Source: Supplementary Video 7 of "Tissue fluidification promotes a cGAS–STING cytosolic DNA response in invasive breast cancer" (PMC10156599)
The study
The authors use human breast epithelial cells, including MCF10.DCIS.com (a model of ductal carcinoma in situ), engineered to express RAB5A when given doxycycline. RAB5A was already known to set densely packed, immobile monolayers into collective motion. They ask what this change means for the cells and their nuclei.

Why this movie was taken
It is one of several tests of nuclear mechanics. Suspended cells are passively flowed through a microfluidic channel (25 × 20 µm) with a 6 × 20 µm constriction. Top half: control (CTR); bottom half: RAB5A-expressing. In each half, the upper strip is a greyscale view of the channel with a red outline (not explained in the paper; it may mark the cell or the nucleus), and the lower strip shows mCherry-H2B (red), which labels the nucleus. Widefield, 10× objective, one picture every 50 ms. Each half has its own printed clock in seconds; the caption says 5 min of recording, but this clip covers far less. Scale bars 50 µm.

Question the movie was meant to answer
How does the nucleus change shape, and how fast, as a cell enters the constriction, and does this differ between control and RAB5A-expressing cells?

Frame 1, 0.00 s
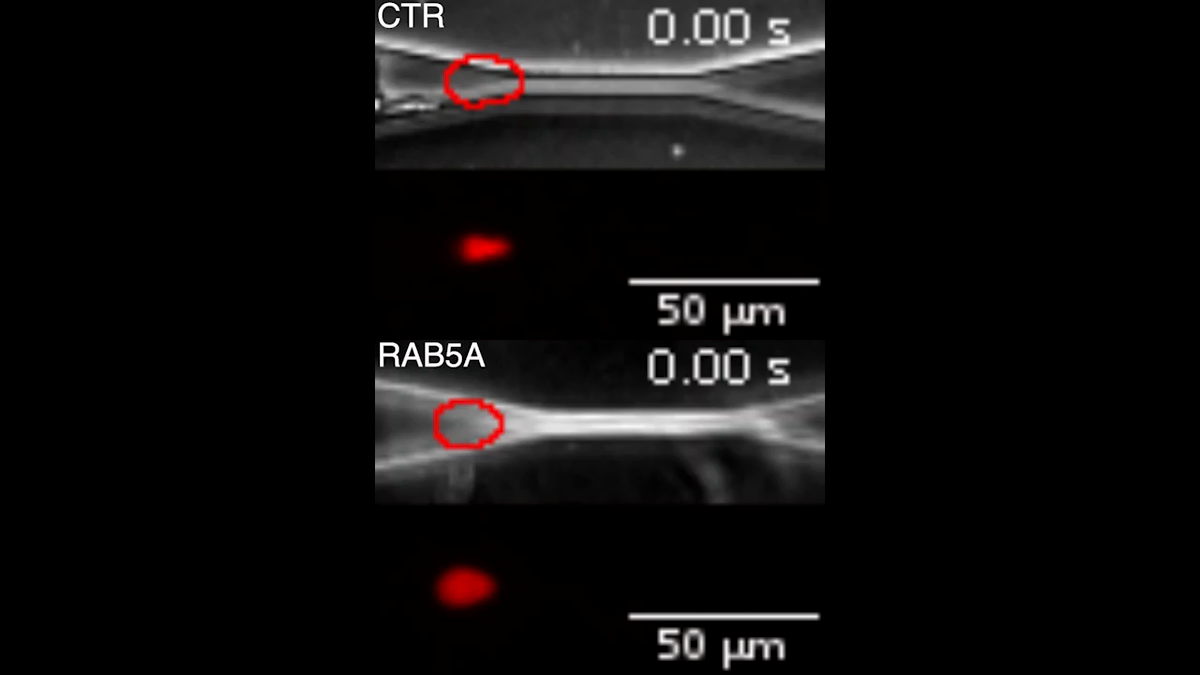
Each half follows a single suspended breast epithelial cell that fluid flow pushes into a slit narrower than its nucleus. The cell isn't crawling, so its entry depends on the driving pressure, the cell's size, wall friction and how readily its cortex, cytoplasm and nucleus deform. The nucleus is usually the stiffest large part: in other cells the lamina, especially lamin A/C, resists large deformation, while chromatin acts as a viscoelastic filling (PMC7175345). mCherry-H2B marks that chromatin, so its outline reports nuclear shape. RAB5A acts on early endosomes, so any effect on the nucleus would probably be indirect, through the cytoskeleton, lamina or chromatin. The test is whether it changes how far and how fast the nucleus yields.

Neither nucleus has entered the slit. The control nucleus is already deformed, about 14 by 7 µm and tapered, with the front of its H2B signal just reaching the mouth. The RAB5A nucleus, about 16 by 11 µm, is a plumper oval only slightly narrowed in front, and it still lies roughly 10 µm or more upstream. The control nucleus is therefore further into the funnel, so this difference can't yet be read as a difference in stiffness; with one cell per condition, nuclear size and orientation could also contribute. The cell bodies can't be made out in the channel view, so the part played by the cytoplasm has to be inferred.

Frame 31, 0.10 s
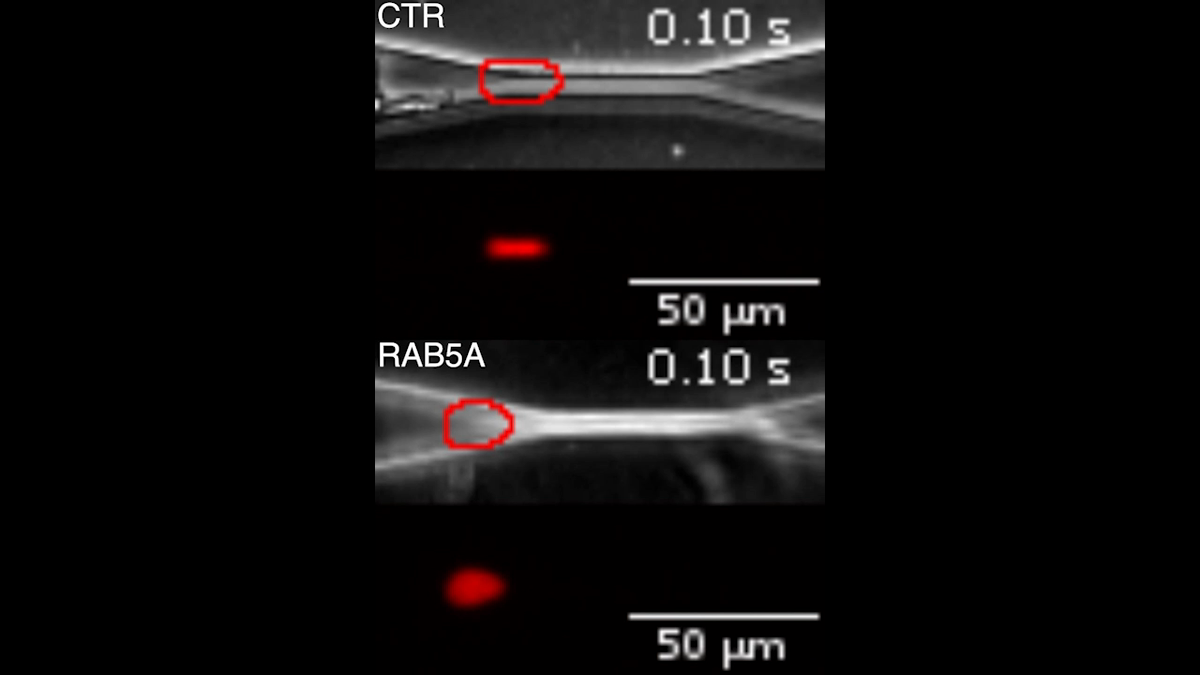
The control nucleus is now being squeezed into the slit, and its chromatin redistributes along the channel axis within a tenth of a second. The narrowed front leads first, leaving a broad rear bulge and a slight waist at 0.05 s. By 0.10 s that bulge has flattened, making a rod about 16.5 by 6 µm whose front has advanced roughly 10 µm and lies inside the slit. The front travelled farther than the rear, so the nucleus stretched as well as moved. This is too fast for lamina or chromatin remodelling, so it is probably passive viscoelastic yielding; some chromatin may also shift into the unseen channel depth.

The RAB5A nucleus drifts only about 2.5 µm, keeping its length and width but becoming more pointed in front as the funnel walls converge. Its slower advance doesn't show greater stiffness: it is still upstream, where the channel is wider and flow should be slower, and has barely been loaded.

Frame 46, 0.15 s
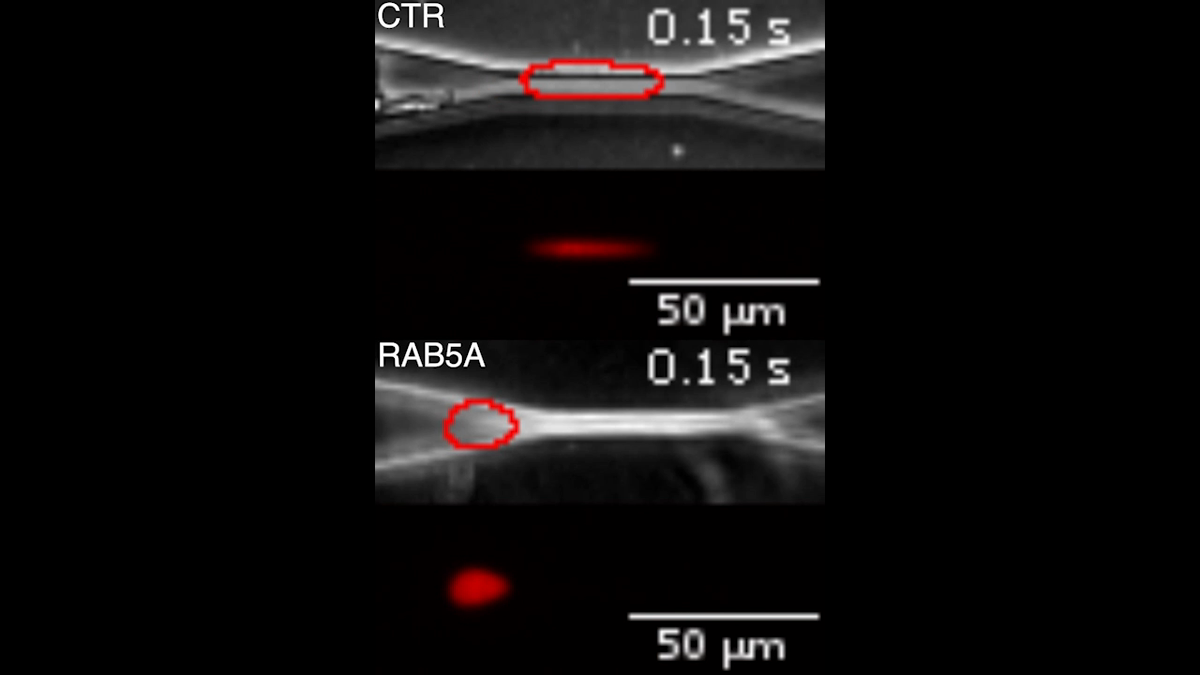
The control nucleus has broken through the entry step and is now carried fast along the slit. Its middle advances about 19 µm in 50 ms, against 4–5 µm in each earlier step, and all the H2B signal lies inside the slit. Probably, once the broad rear has been narrowed, resistance falls and the flow accelerates the cell.

The signal lengthens about 1.6- to 1.8-fold, to somewhere between 27 and 34 µm depending on where its faint ends are cut, slims slightly and dims. Its total H2B signal is unchanged, so the same chromatin is spread over a longer track rather than lost. The added length is less than the distance travelled, so motion during the exposure could by itself account for it; some stretching is possible, but the length cannot be read as true strain. The fainter front could reflect uneven chromatin or acceleration during the exposure.

The RAB5A nucleus creeps only about 1 µm, still a front-pointed oval upstream of the slit, so its yielding remains untested. In both cells the outline follows the H2B signal, and here it lengthens along with the smeared chromatin, suggesting that it was traced from the nuclear signal. It lies outside the H2B edge, so it overstates nuclear width.

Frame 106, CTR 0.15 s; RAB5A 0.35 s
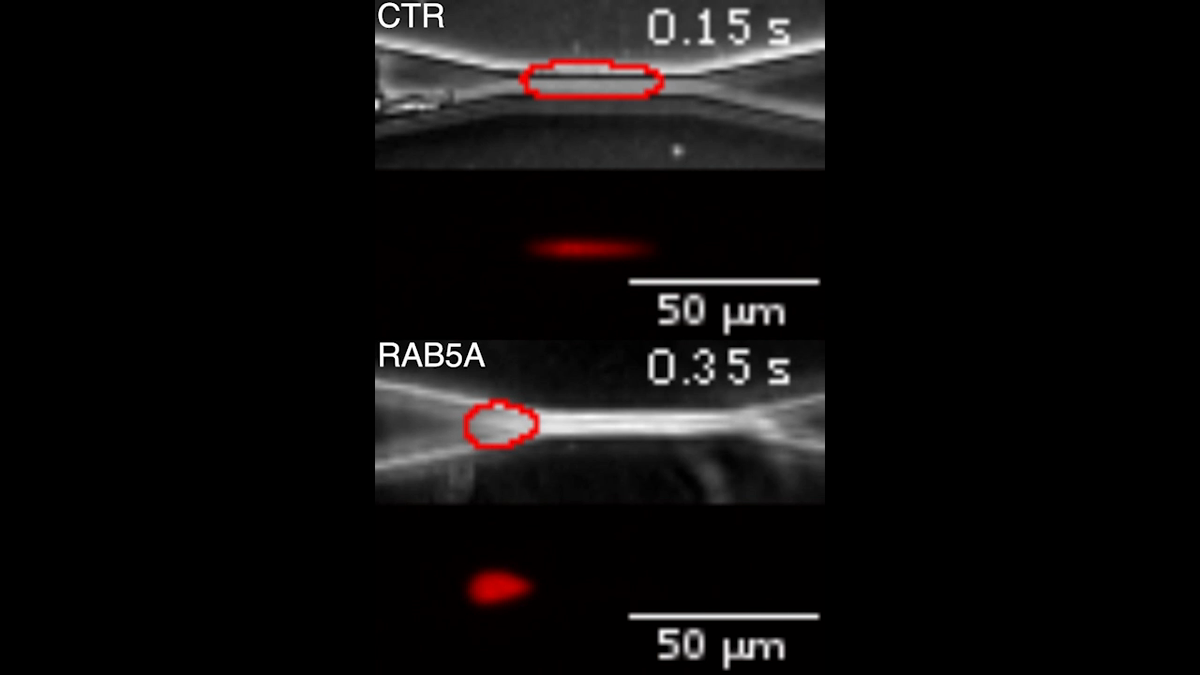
The RAB5A nucleus first speeds up with the narrowing stream and then slows as the converging walls begin to load it. It advances about 5.4 µm in 0.20 s, but unevenly: just under 1 µm in the first 50 ms, 1.6–1.9 µm in each of the next two, and about 1 µm in the last. The H2B signal lengthens slightly, from about 16.5 to 17.5 µm, and narrows from about 10 to 9 µm, becoming a teardrop as the front is squeezed while the rear stays rounded.

Fluid should speed up in a narrowing channel, so the brief surge is what carriage by the flow predicts. The slowing that follows, as the nucleus narrows, suggests that the cell is starting to plug the funnel and that its deformation and wall friction now limit progress. The nucleus, cortex and cytoplasm could each contribute, and unsteady driving flow could give a similar surge.

The control clock and image are frozen at 0.15 s, so its nucleus hasn't stalled in the slit. Matched by position, the RAB5A nucleus is still broader than the control was at the mouth (about 14 by 7 µm), but it was also larger when first seen, and pressure may differ, so greater stiffness doesn't follow.

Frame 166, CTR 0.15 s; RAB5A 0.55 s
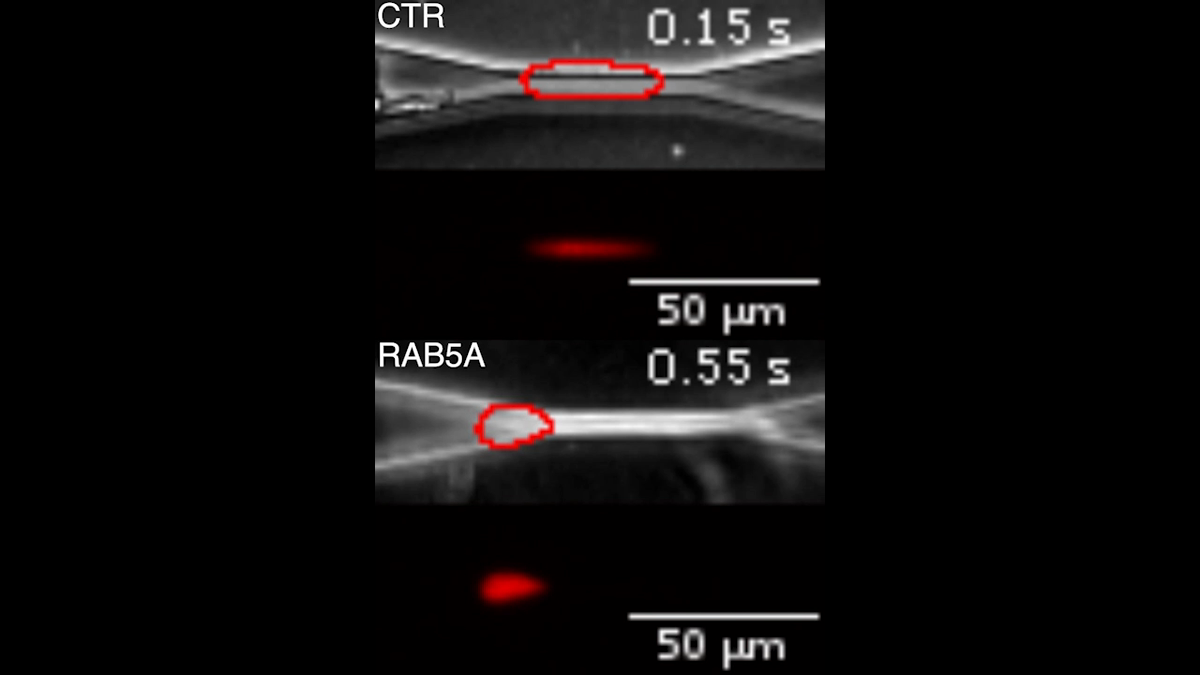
The RAB5A nucleus is starting to enter the slit by slow creep, and it meets more resistance as the walls close on its widest part. Its H2B signal advances about 3.2 µm in 0.20 s, its step shrinking evenly from about 0.8 to 0.7 µm per 50 ms after a peak of nearly 1.9 earlier, without a pause or a sudden jump. The teardrop slims from about 9 to 8 µm while lengthening by less than 1 µm, and its tip has just reached into the mouth, with the broad rear still in the funnel.

This is what a viscoelastic body would do under steady load: the front gives way first, while the bulk probably limits passage until it has narrowed enough. Wall friction and the cortex could slow it too.

The control front went from the mouth to well inside within 0.10 s, so this entry is slower. However, the control nucleus was already slimmer when its clip began, and how long that narrowing took is unseen; its half remains frozen.

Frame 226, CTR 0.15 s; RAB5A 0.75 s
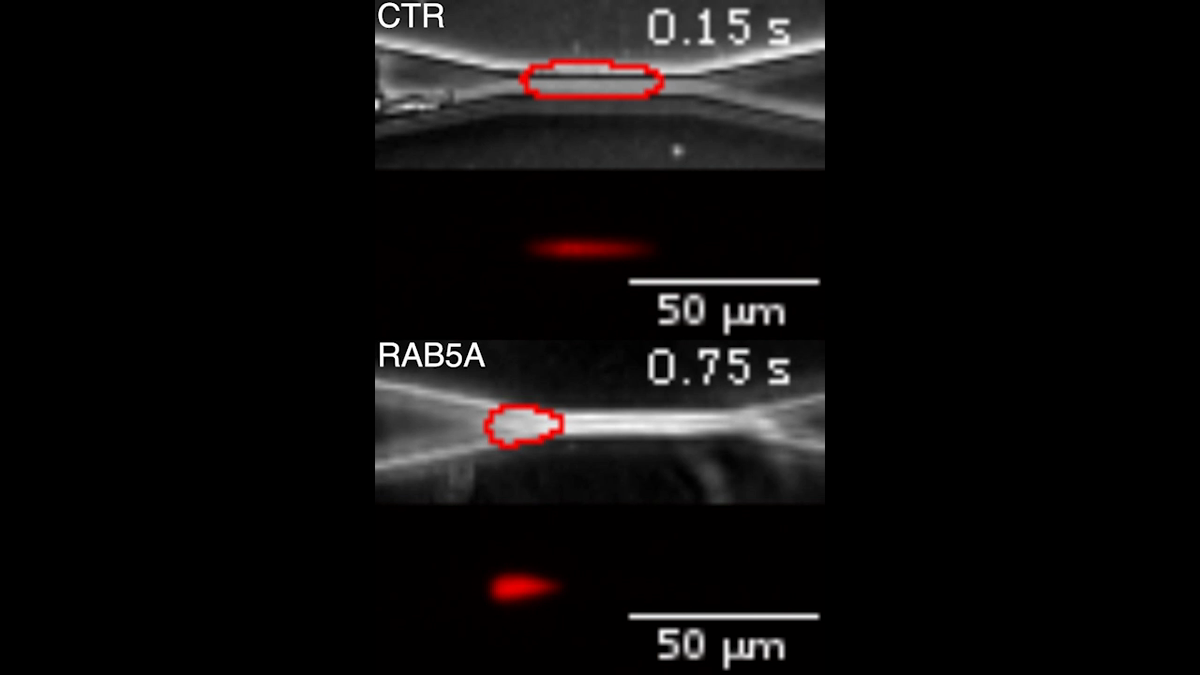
The RAB5A nucleus is still creeping into the slit, and its progress has fallen to its slowest yet as more of it is wedged between the walls. It advances only about 2.7 µm in 0.20 s, its steps dropping to about 0.6 µm per 50 ms before a slight pick-up to 0.7, with no release. The front gains slightly more ground than the rear, so the H2B signal stretches by about 1 µm to around 19 µm and slims from about 8 to 7.5 µm. The tip, now sharper, lies a few micrometres inside the mouth, while the rounded rear remains in the funnel.

Chromatin and envelope are probably being drawn forward into the tip while the broad rear holds the cell back. The slowing fits viscoelastic creep against a rising load, but growing wall contact or a falling driving pressure would look similar. The nucleus has not yet reached the roughly 6 µm width at which the control nucleus broke through, so its fast phase, if it has one, is still to come.

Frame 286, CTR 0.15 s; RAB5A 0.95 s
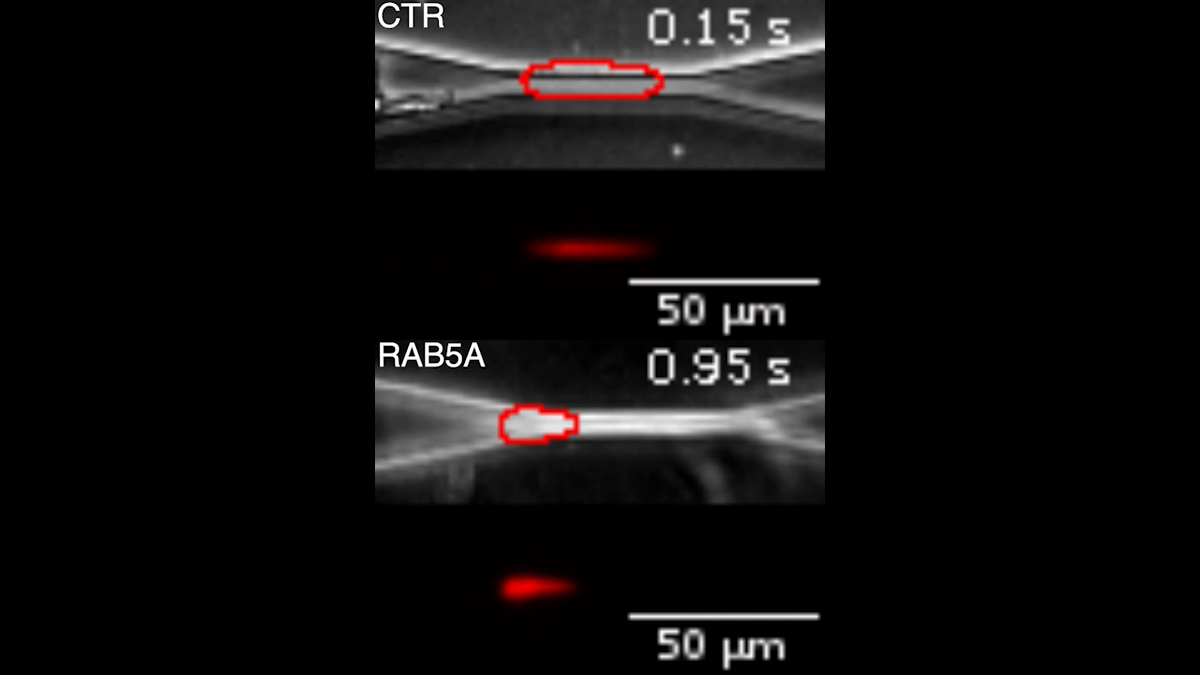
The RAB5A nucleus is now being drawn out into the slit, its front yielding more readily than its wedged rear. Over 0.20 s the H2B front advances about 4 µm and the rear only about 2.5–3 µm, stretching the signal from about 19 to 20.5 µm and slimming its broadest part from about 7.5 to just under 7 µm. A narrow nose lies within the mouth and widens at a shoulder to the bulky rear, which the funnel walls still squeeze.

The front moves in even steps of about 1 µm per 50 ms, so the earlier slowing has levelled off and may have slightly reversed. Resistance is probably no longer growing, as the narrowing rear requires less further deformation, although a small rise in driving pressure would look similar. Steady lengthening without snap-through still fits viscoelastic creep, with chromatin probably shifting forward inside the stretching envelope. The nucleus remains thicker than the control's roughly 6 µm at breakthrough.

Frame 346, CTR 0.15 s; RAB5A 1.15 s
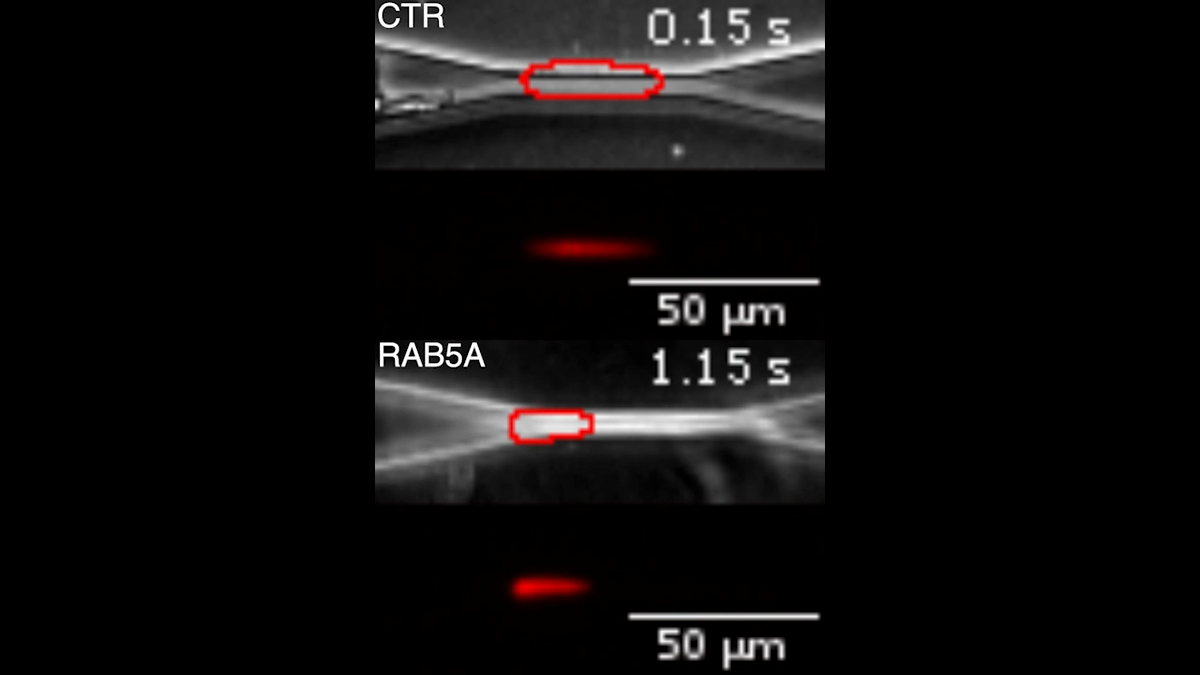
The RAB5A nucleus keeps flowing into the slit as its bulky rear gives way, so it is changing from a teardrop into a blunt-backed rod. Its H2B front advances about 4 µm in 0.20 s and its rear about 3 µm. The signal stretches by roughly 1 µm to about 21.5 µm while the broadest part slims from just under 7 to about 6 µm. The shoulder between nose and rear is nearly smoothed out, and probably slightly more than half the nucleus now lies between the parallel walls.

The front holds its pace near 1 µm per 50 ms while the rear quickens, so the nucleus as a whole gains speed gently, from about 0.8 to nearly 1 µm per 50 ms. Less of it remains to be narrowed, and resistance is probably starting to fall. Yet it isn't released, although its widest part now matches the control's roughly 6 µm just before breakthrough. Growing wall contact, a cell body still being squeezed behind it, or lower driving pressure could hold it back; the cell body itself can't be seen.

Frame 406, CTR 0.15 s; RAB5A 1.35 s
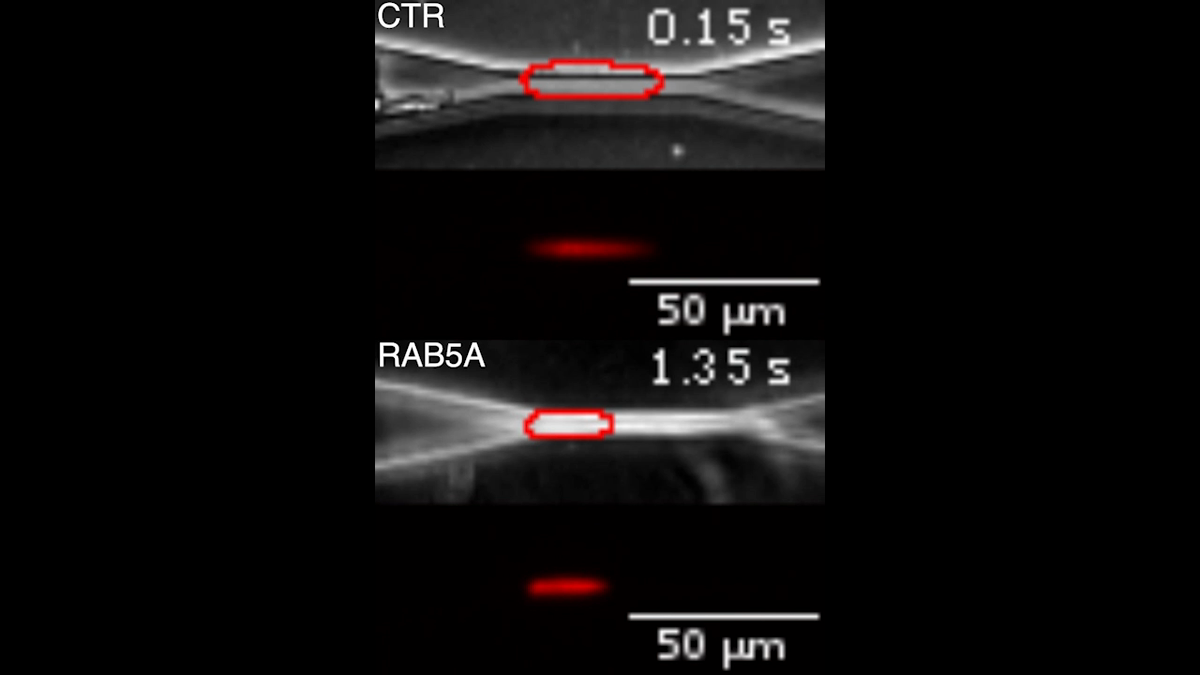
The RAB5A nucleus has now been narrowed along its whole length and is slipping into the slit at a growing pace. Over 0.20 s its H2B front advances nearly 5 µm and its rear just over 4 µm, so the rear is nearly keeping pace and the length barely changes, at about 22 µm. The rear bulge slims from about 6 to 5 µm, leaving a near-uniform rod whose last 4 µm or so still lie in the end of the funnel.

The H2B signal, previously brightest at the rear, is more even and now peaks just ahead of the middle; the centre of the signal moves farther than either end. Chromatin has probably been displaced forward as that bulge was squeezed flat, although the rear loses more signal than the front gains, so a change of focus or thickness may contribute.

Its steps grow from about 1.2 to 1.7 µm per 50 ms, a progressive acceleration, so resistance at the entry is easing. Yet the control nucleus broke through within 50 ms of reaching a similar width, whereas this one hasn't; wall friction along the longer nucleus, the unseen cell body behind it or lower driving pressure could still be holding it.

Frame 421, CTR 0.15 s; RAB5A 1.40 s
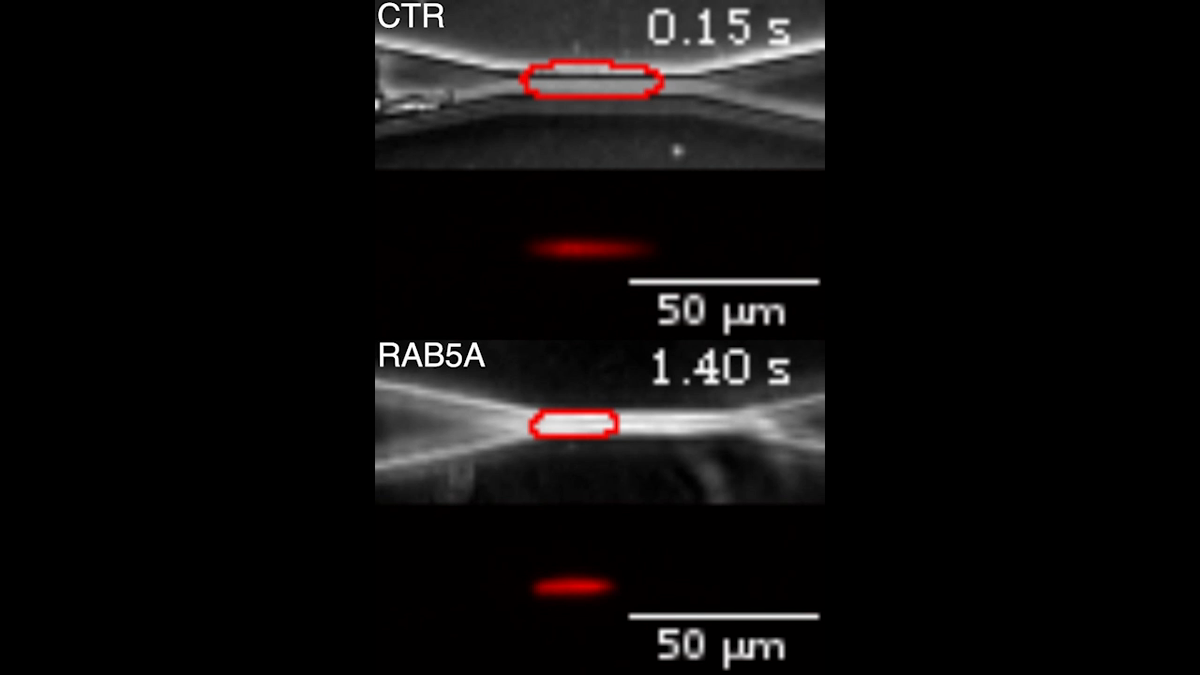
The RAB5A nucleus now slides into the slit without further visible change in length or greatest width. The front and rear of its H2B signal both advance about 1.6 µm in 50 ms, so it moves as one rod, about 22 by 5 µm. Only its tapered tail, the last 2–3 µm, is still just short of the parallel walls. This is its fastest step since it began to enter, so the speed-up is continuing, but it is still far below the control's jump of about 19 µm in one step, although this nucleus is now at least as narrow as the control's was before release.

With little shape change left to make, reshaping of the nucleus is probably no longer the main brake. Friction along the nucleus pressed against the walls, or the cell body behind it still being squeezed in, could now set the pace, and lower driving pressure remains possible. The slow passage at this stage is therefore weak evidence about nuclear stiffness; the preceding gradual narrowing is more informative. The control half is still frozen.

